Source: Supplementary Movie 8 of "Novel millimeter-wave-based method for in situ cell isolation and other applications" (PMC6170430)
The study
The authors built a microscope attachment that uses 94 GHz millimeter waves to heat a small spot of an adherent cell culture for a few seconds, and tested how cultured mammalian cells respond to different temperatures.

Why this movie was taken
It follows a treated culture over many hours. A confluent culture of human U2OS osteosarcoma cells was heated to 50 °C for 2–3 seconds in one spot; the red circle drawn on the frames marks the heated area, and cells outside it are the unheated surroundings. It is a single greyscale transmitted-light view with no fluorescence shown (the exact contrast mode is not stated); the matching figure says the cells express NLS-RFP. Filming began 30 minutes after heating, so the printed clock (0 h 00 m to 15 h 55 m) starts then. The frame interval is not stated. The row of dark dots at the right edge is the grid line of the coverslip, with dots every 20 µm.

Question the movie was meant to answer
What happens over about 16 hours to cells inside the briefly heated area, and to the cells around it?

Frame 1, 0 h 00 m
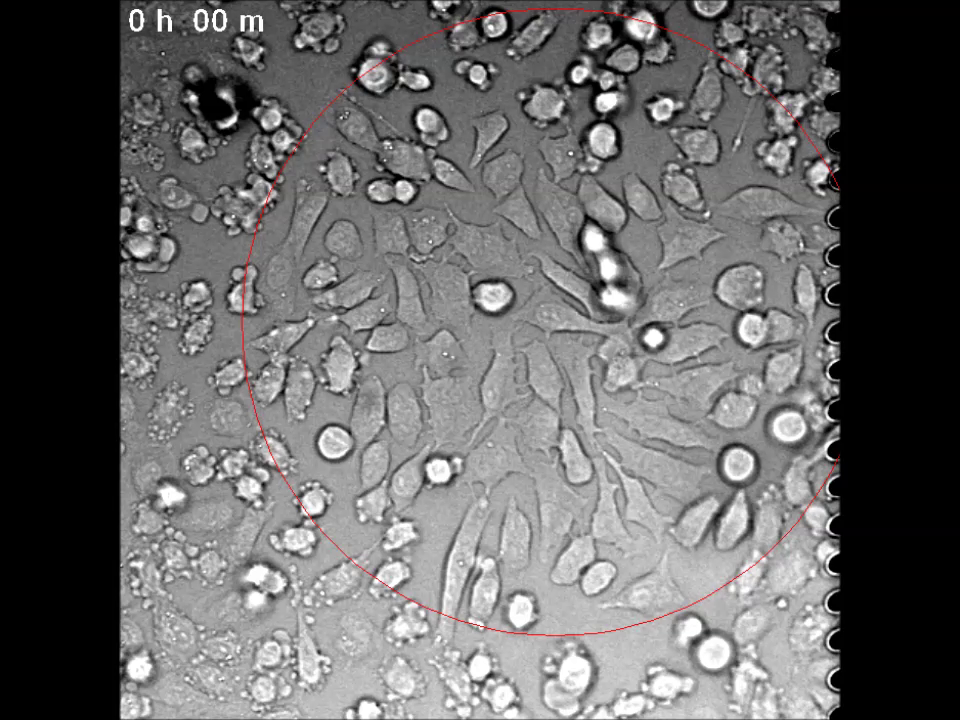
U2OS cells are human osteosarcoma cells that grow as a flat sheet, held to the coverslip by integrin adhesions and spread by an actomyosin cytoskeleton. A healthy cell must keep its membrane sealed to its cortex, its proteins folded and its adhesions intact. Two to three seconds at 50 °C challenges all three, and the experiment asks who survives, who dies and whether neighbours refill the spot.

Thirty minutes after heating, the damage follows a striking spatial pattern. In the middle of the heated area most cells remain flat and angular, with pointed processes, smooth edges and visible nuclei, although gaps separate them and a few have rounded into refractile balls. Toward the circle's rim and outside it, many cells have contracted and are studded with blebs, while others look flat and granular. Blebs form where membrane lifts off the cortex, usually under myosin-driven pressure, so they suggest cells that were still active enough to react.

A spread shape does not prove health: the central cells may have been stiffened in place by protein denaturation, or they may be viable. Blebbing outside probably reflects heat spreading beyond the circle, or a general stress on the culture. One frame cannot decide; later movement, blebbing or detachment will.

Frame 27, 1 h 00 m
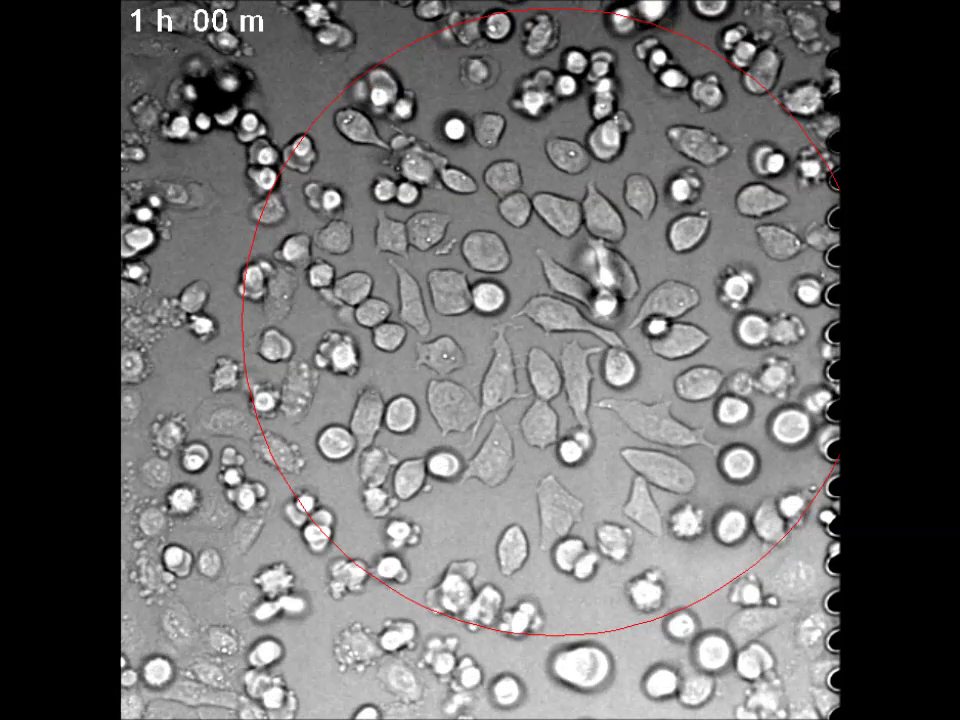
The central cells are now losing their grip on the coverslip. Over this hour they draw in their pointed processes and shrink to smooth ovals and teardrops, widening the gaps between them. Retraction is asynchronous: a star-shaped cell right of centre is compact by 19 minutes, a long cell near the rim pulls in only in the last ten, and several cells in the middle still hold out thin processes. Because the rim cells had contracted first, the collapse seems to be spreading inward.

This argues against my suggestion that the central cells were stiffened in place. Probably their integrin adhesions are failing while residual cortical tension pulls the body in; whether myosin is still working or the recoil is passive cannot be told here. Most retract without blebs, but some round up and bleb, which suggests cortical contraction persists in those.

Outside, many cells remain blebbed or have become bright balls, while some at the lower left stay flat. No cells have yet moved in to fill the gaps.

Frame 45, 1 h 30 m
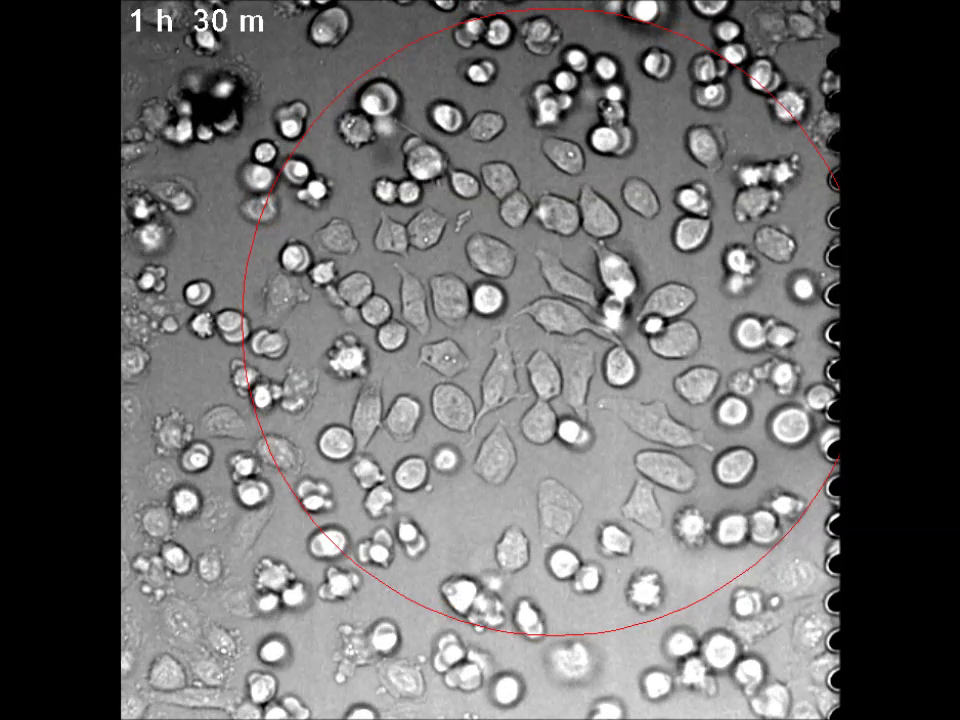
The culture is separating into a passive core and an active rim. In the middle of the heated area, several cells barely change in 30 minutes: the central star-shaped cell and its long neighbours still hold thin processes, while others only smooth slowly into ovals, without blebs. I ruled out heat-stiffening too readily, because this core could have had its cortex and adhesions partly fixed by protein denaturation, or be too depleted of ATP to contract.

Toward the rim, cells are still doing mechanical work. Near the upper right, one flat cell pushes out a lobe around 1 h 14 m and is compact by 1 h 30 m, and a smooth oval cell begins blebbing in the last ten minutes. A teardrop cell at the upper left also rounds and blebs at the end. Blebs that reshape within five minutes suggest working actomyosin, so these cells probably have energy left and may be dying by a regulated route such as apoptosis, though morphology alone cannot prove it.

No cells have entered the gaps.

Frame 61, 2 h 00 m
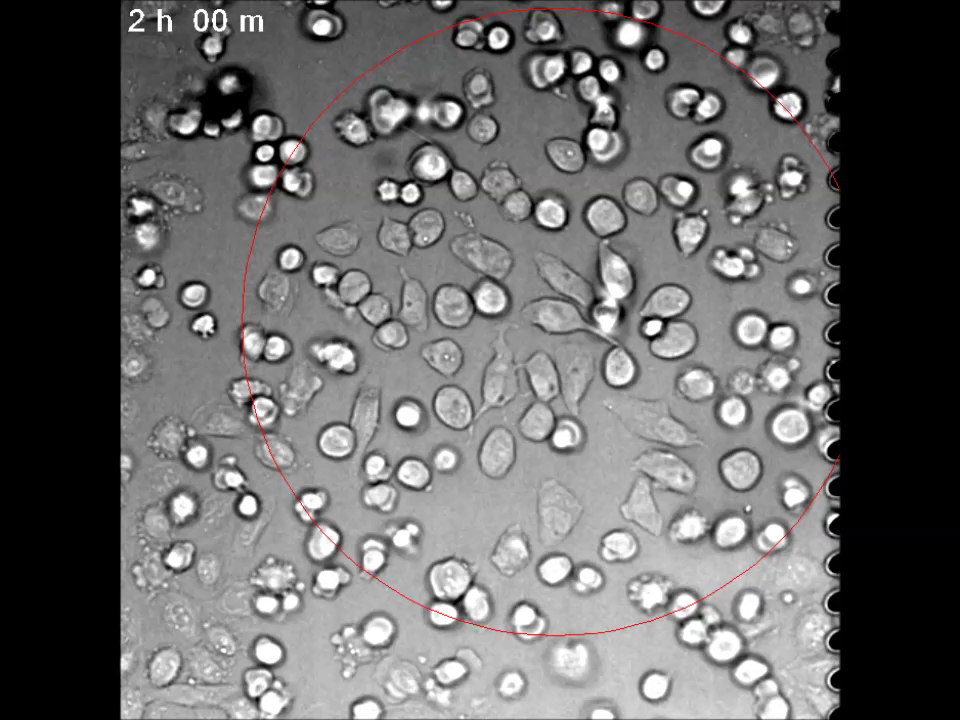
Active contraction is now reaching cells that had looked quiet, so the passive core is smaller than I thought. Just above the centre, one oval cell throws out broad lobes by 1 h 35 m, reshapes them over the next 15 minutes and is a compact refractile ball by 2 h 00 m. Its upper-left neighbour, smooth until about 1 h 50 m, then begins to bleb, and a flat oval left of centre rounds up by 1 h 45 m. These cells evidently kept enough ATP and myosin for delayed contraction, which fits regulated death with a variable lag better than immediate heat-killing, though no death marker is shown.

A few cells move the other way: an oval above and left of the centre gradually elongates and regains a thin, pointed margin, and one toward the lower right becomes angular. That may be early re-spreading, or passive flattening.

The star-shaped central cell and its closest neighbours barely change, so they could still be fixed by heat.

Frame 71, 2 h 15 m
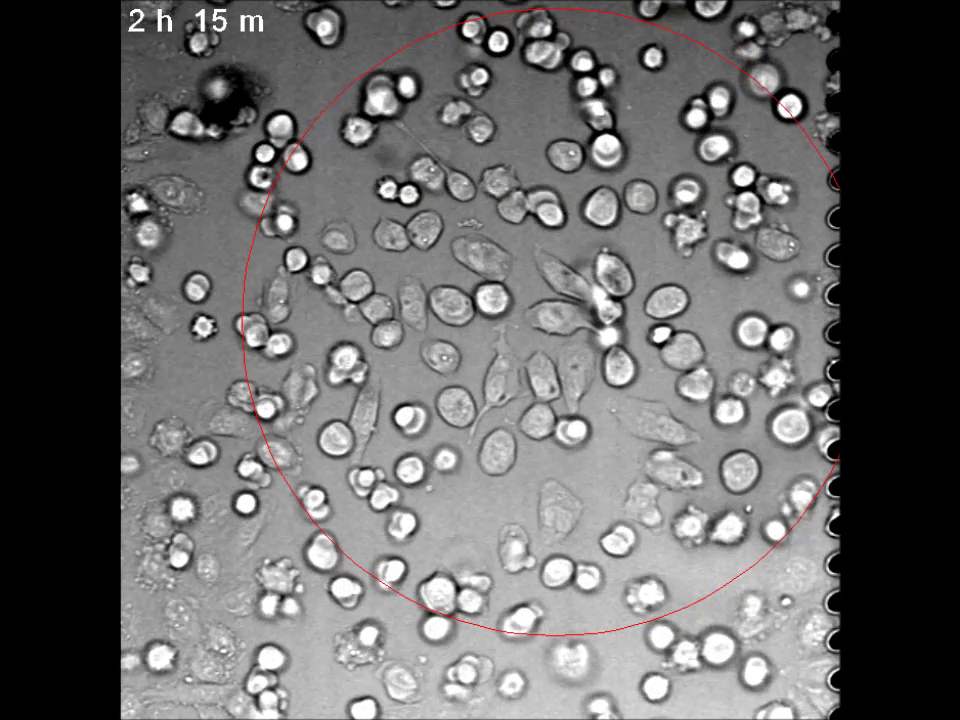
Delayed contraction keeps spreading through the heated area, cell by cell. Right of centre, a teardrop cell with a few blebs at its ends becomes covered in them by 2 h 15 m, and a refractile cell above the centre bulges at 2 h 05 m, smooths by 2 h 10 m, then bulges again. This repeated cycle suggests that myosin squeezes the cortex, membrane herniates and actin rebuilds beneath it [PMC4632591], which takes ATP. A clustered bleb-bearing cell nearby becomes more compact, so blebs are being reabsorbed or shed.

The angular cell toward the lower right now crumples into a lobed shape, so the early re-spreading I suggested is unlikely there; it was probably a pause before collapse. A flat cell near the bottom of the circle also narrows and blebs.

Contraction can also end abruptly. At the upper left, a refractile ball still carrying a broad lobe at 2 h 00 m is by 2 h 05 m a smaller, pale, granular body, and it does not move or bleb again by 2 h 15 m. Its membrane probably ruptured and leaked, though no permeability dye is shown. The star-shaped cell and its closest neighbours still hardly change, and no cells enter the gaps.

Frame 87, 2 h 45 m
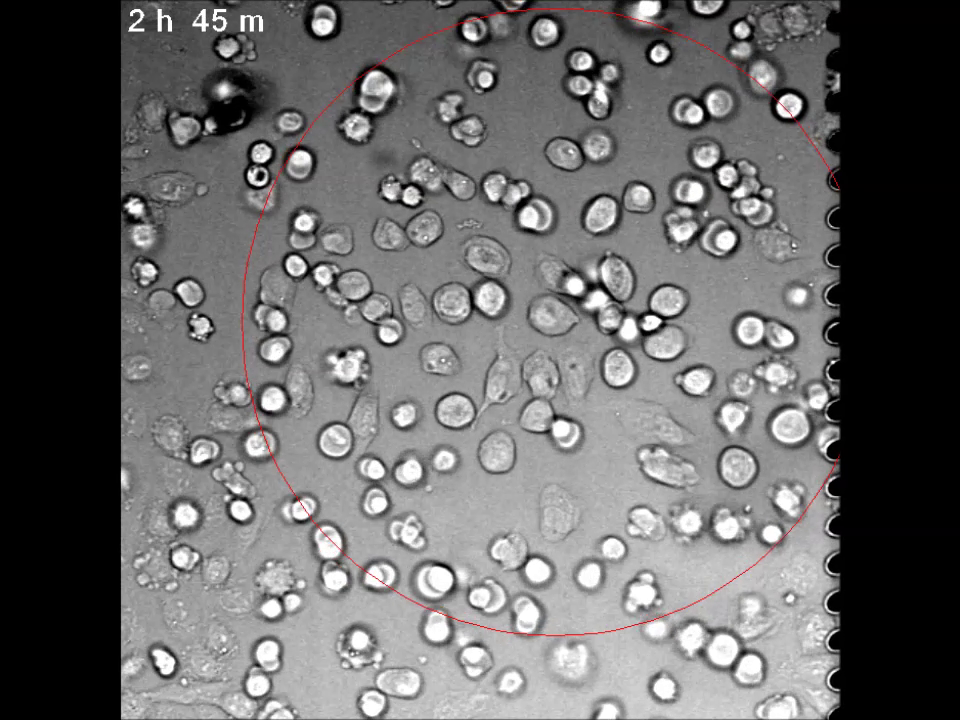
The last quiet cells beside the star-shaped cell are starting to give way, which weakens my idea that the whole core was fixed by heat. Just above and to its right, a long cell draws in its tapered tail between 2 h 25 m and 2 h 35 m and becomes a broad oval, and the spindle cell above it shortens by 2 h 40 m. Near the upper left, the teardrop cell draws in the outer part of its long thin tether, roughly 13 µm between 2 h 25 m and 2 h 45 m, with a thickened tip. These cells probably released their last adhesions, letting cortical tension pull the process in, though passive recoil remains possible.

Active contraction also reaches the core: at 2 h 45 m the star-shaped cell's nearest right neighbour has a lobed edge, so its cortex may still be working. Elsewhere, two ovals above centre change shape repeatedly, while cells toward the upper right keep remodelling their blebs, which suggests continuing energy use.

The star-shaped cell itself still holds its processes. I see no cell crawling into the gaps.

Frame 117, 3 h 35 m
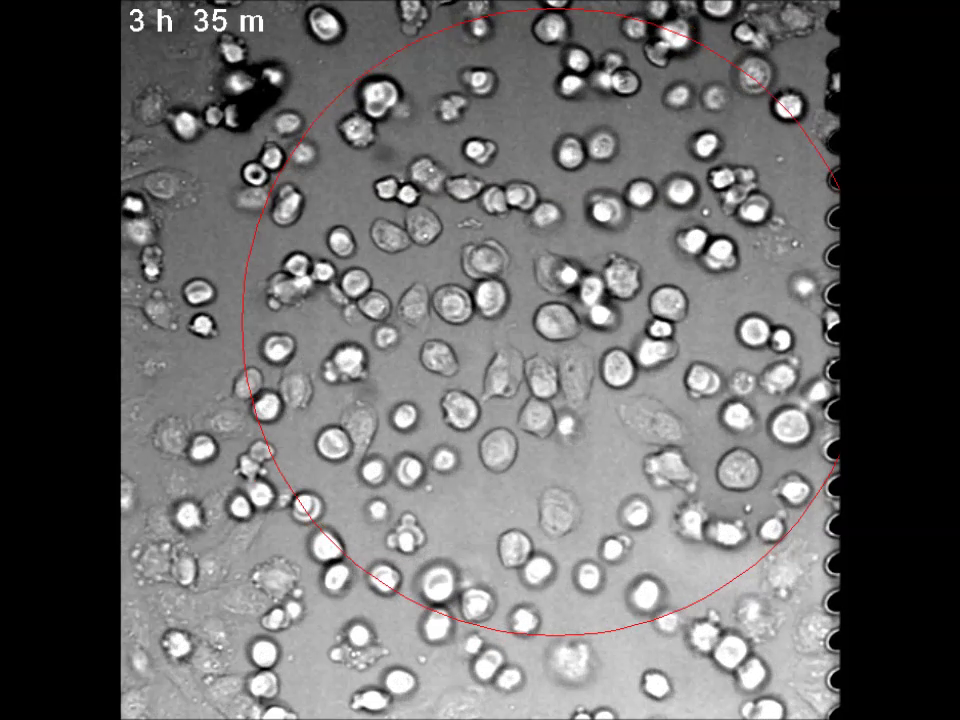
Contraction has now reached the star-shaped cell at the centre, so little is left of my idea that the core was fixed by heat. By 3 h 35 m it has drawn in its long trailing process and become a blunt teardrop, and its nearest right neighbour has narrowed to a smaller, brighter oval. Last adhesions probably let go under cortical tension, though passive recoil could also do this.

Other cells are clearly active. Above and right of centre, an oval spreads into an angular shape by 3 h 00 m, rounds up by 3 h 10 m, throws out broad lobes, then becomes a refractile ball. A lower neighbour, smooth until 3 h 10 m, bulges by 3 h 20 m; another scallops only in the last ten minutes. Such staggered onsets suggest each cell crosses a death threshold at its own time, while still having ATP for myosin.

A few pale, flat cells inside the circle hardly change. The gaps remain empty.

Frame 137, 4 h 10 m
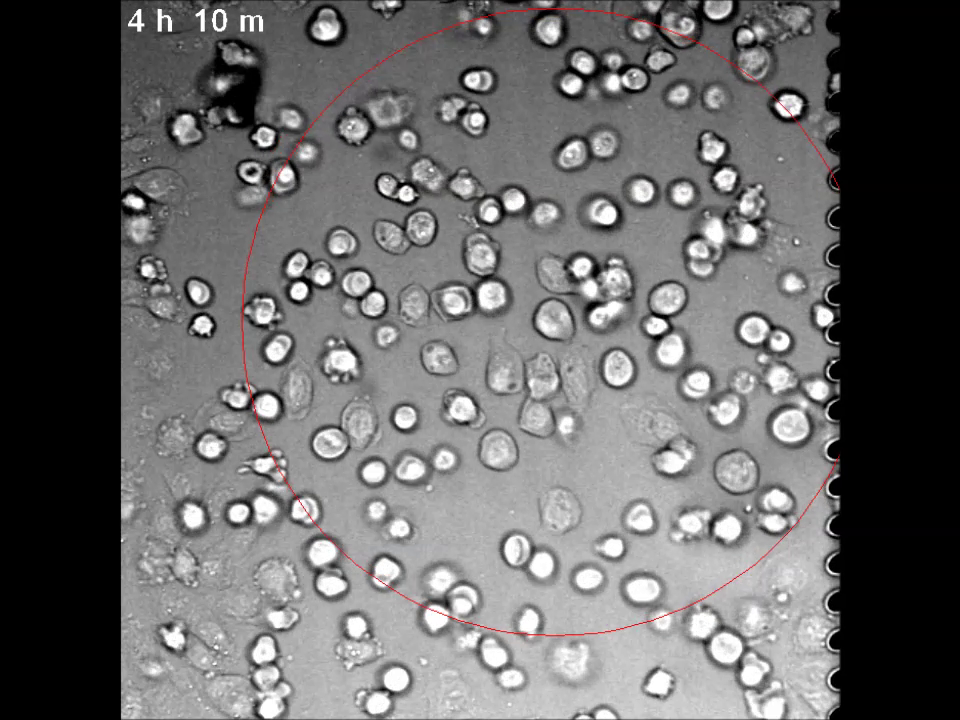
Contraction and death now overlap. At the upper left, just inside the rim, a large refractile ball keeps reshaping broad lobes until 4 h 00 m, then is pale and angular at 4 h 05 m and a blurred, granular body by 4 h 10 m. Such a quick, lasting loss of refractility probably means its membrane ruptured while the cortex was still contracting, though no permeability dye is shown.

Near the centre, the former star-shaped cell draws in its lower tail and is a pale oval by 4 h 00 m. A thin upper process shows at 4 h 10 m, but focus sharpens at that moment, so it was probably there all along and is not evidence of new protrusion. Its right neighbour rounds, becomes lobed around 3 h 55 m and is angular at the end, which suggests a working cortex. Left of centre, two pale flat cells broaden or lengthen, although passive flattening could do this.

Toward the lower right, an angular cell crumples by 3 h 50 m and becomes a refractile, lobed body. At the upper right, blebs keep reshaping while two rounded cells shift against a neighbouring cluster, more likely weakly held and drifting than crawling. Flat cells persist outside to the left, but none advances into the gaps.

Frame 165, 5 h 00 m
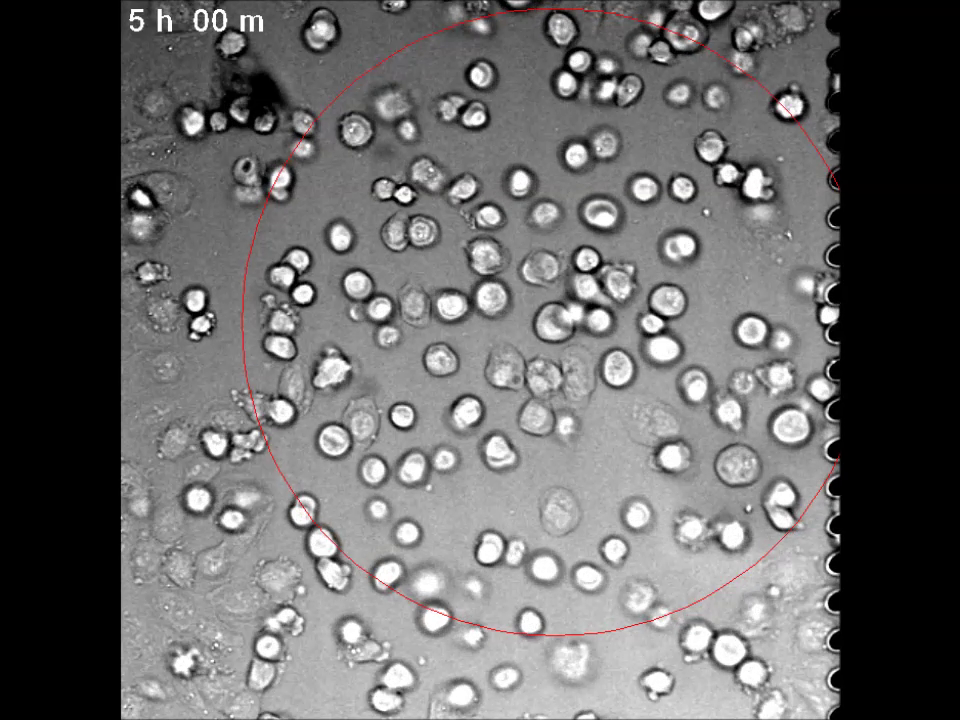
Another cell in the heated area appears to pass from contraction to membrane failure. Near the bottom of the circle, a cell stays a bright, refractile ball until 4 h 45 m, then is pale and granular by 4 h 50 m and stays so. Such an abrupt loss of refractility probably means its membrane ruptured and its contents leaked, as dying cells do late in apoptosis or in necrosis, though no permeability dye is shown. Pale, immobile cells nearby may be similar ghosts.

Others are still contracting. Below the centre, a smooth oval becomes lobed around 4 h 45 m and refractile by 5 h 00 m. Above and right of centre, one cell's broad lobe repeatedly changes position, so its cortex probably still weakens and reseals locally.

The star-shaped cell's thin upper process, still present at 4 h 15 m, is gone by 4 h 20 m, so its remaining grip was weak. At the upper right the cell cluster breaks apart, leaving one ball isolated. The gaps remain unfilled.

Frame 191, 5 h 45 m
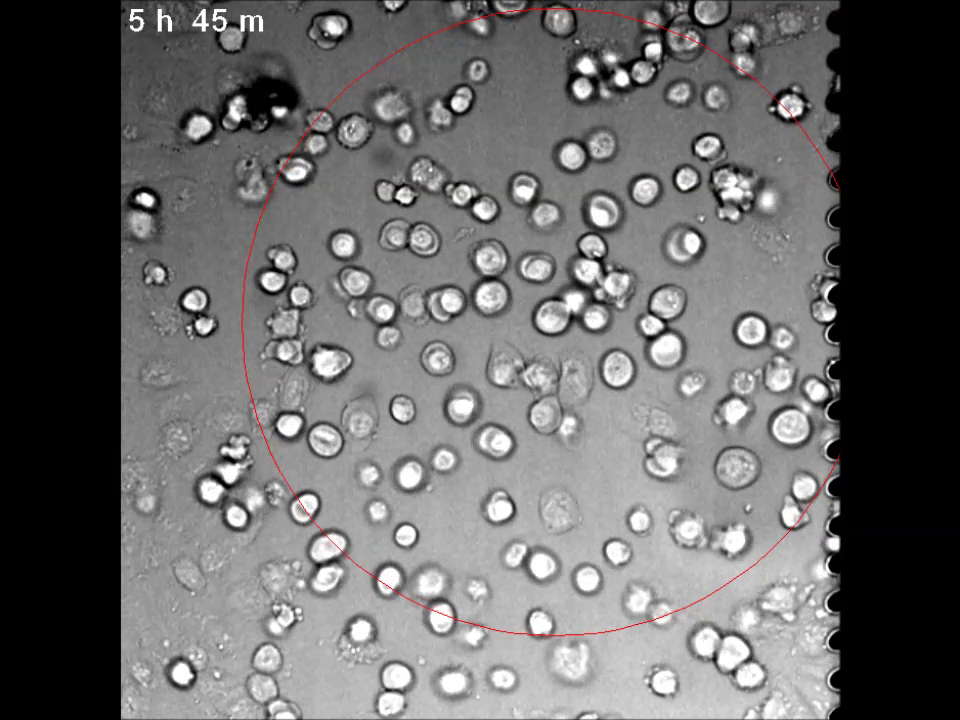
A living neighbour now enters the heated area. From about 5 h 10 m a broad, flat, granular cell crosses the upper rim; by 5 h 35 m its front lies roughly 30 µm inside, beneath a group of rounded cells that shift as it arrives, and its rear narrows toward the rim. Actin protrusion and new integrin adhesions probably carry it. At 5 h 40 m to 5 h 45 m its outline fades to a faint granular patch, so it has either spread very thin or let go.

Rounded cells nearby are still running their cortex. Right of centre, one ball carries a broad, smooth lobe that shifts from side to side, is almost gone at 5 h 25 m and returns by 5 h 40 m; such travelling lobes probably form where contracting cortex tears and is rebuilt, which needs ATP. A pale, granular cell above the central group contracts into a small refractile ball by 5 h 40 m, so I was too quick to suggest that pale, quiet cells are ghosts.

Another cell, to the right, does resemble membrane failure: refractile at 5 h 15 m, it is small, dull and granular by 5 h 25 m and does not recover. At the upper right, a cluster becomes a knot of small lobes, perhaps apoptotic fragmentation. The rest of the gaps stay open.

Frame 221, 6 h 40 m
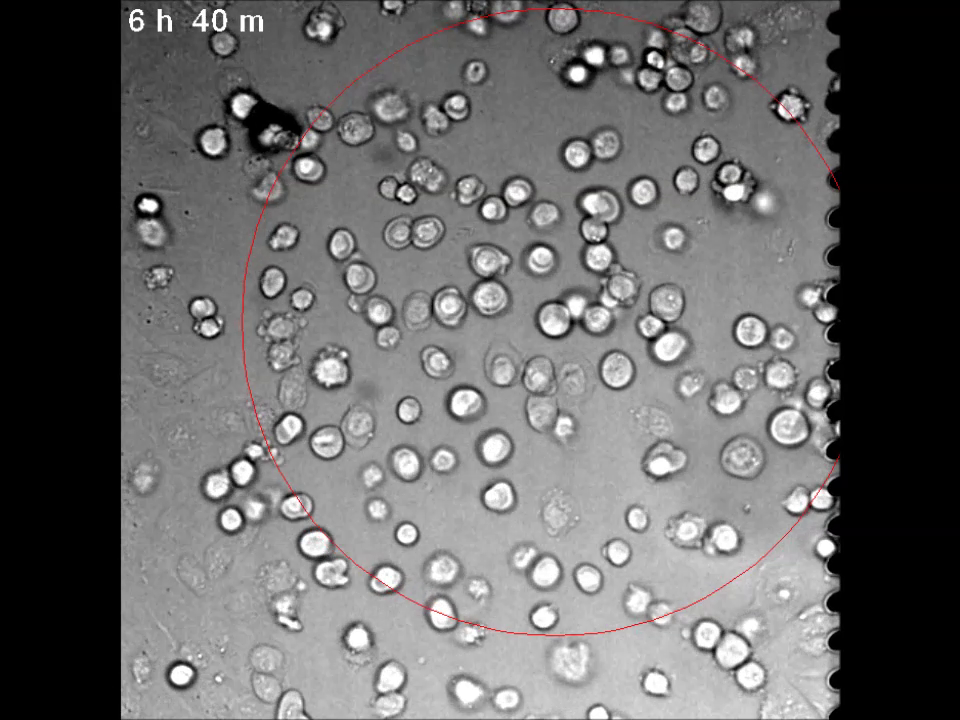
One lobed ball to the right of centre now probably fails at its membrane. At 5 h 45 m it is still large, with the broad travelling lobe I described, but by 5 h 55 m it is a small, dull, granular body, and it neither swells nor blebs again in the next 45 minutes. Sudden, lasting loss of volume and motion suggests the thinly supported lobe tore and contents leaked, though no permeability dye is shown.

Its neighbours still run their cortex. Just above the centre, one cell pushes out a smooth lobe by 5 h 55 m that shifts around the body and has mostly gone by 6 h 40 m. Near the left rim, a bright, angular cell becomes ringed with blebs. So contraction can last hours, and collapse, when it comes, takes minutes.

The central pale cells stay attached but become rounder. Outside, toward the lower right, a lumpy patch now shows flatter, clearer-edged cells, possibly survivors re-spreading. Inside the upper rim, the cell that crossed in shows only as a faint granular patch beside rounded cells, so it is probably still there but very thin. No further cell is seen to enter.

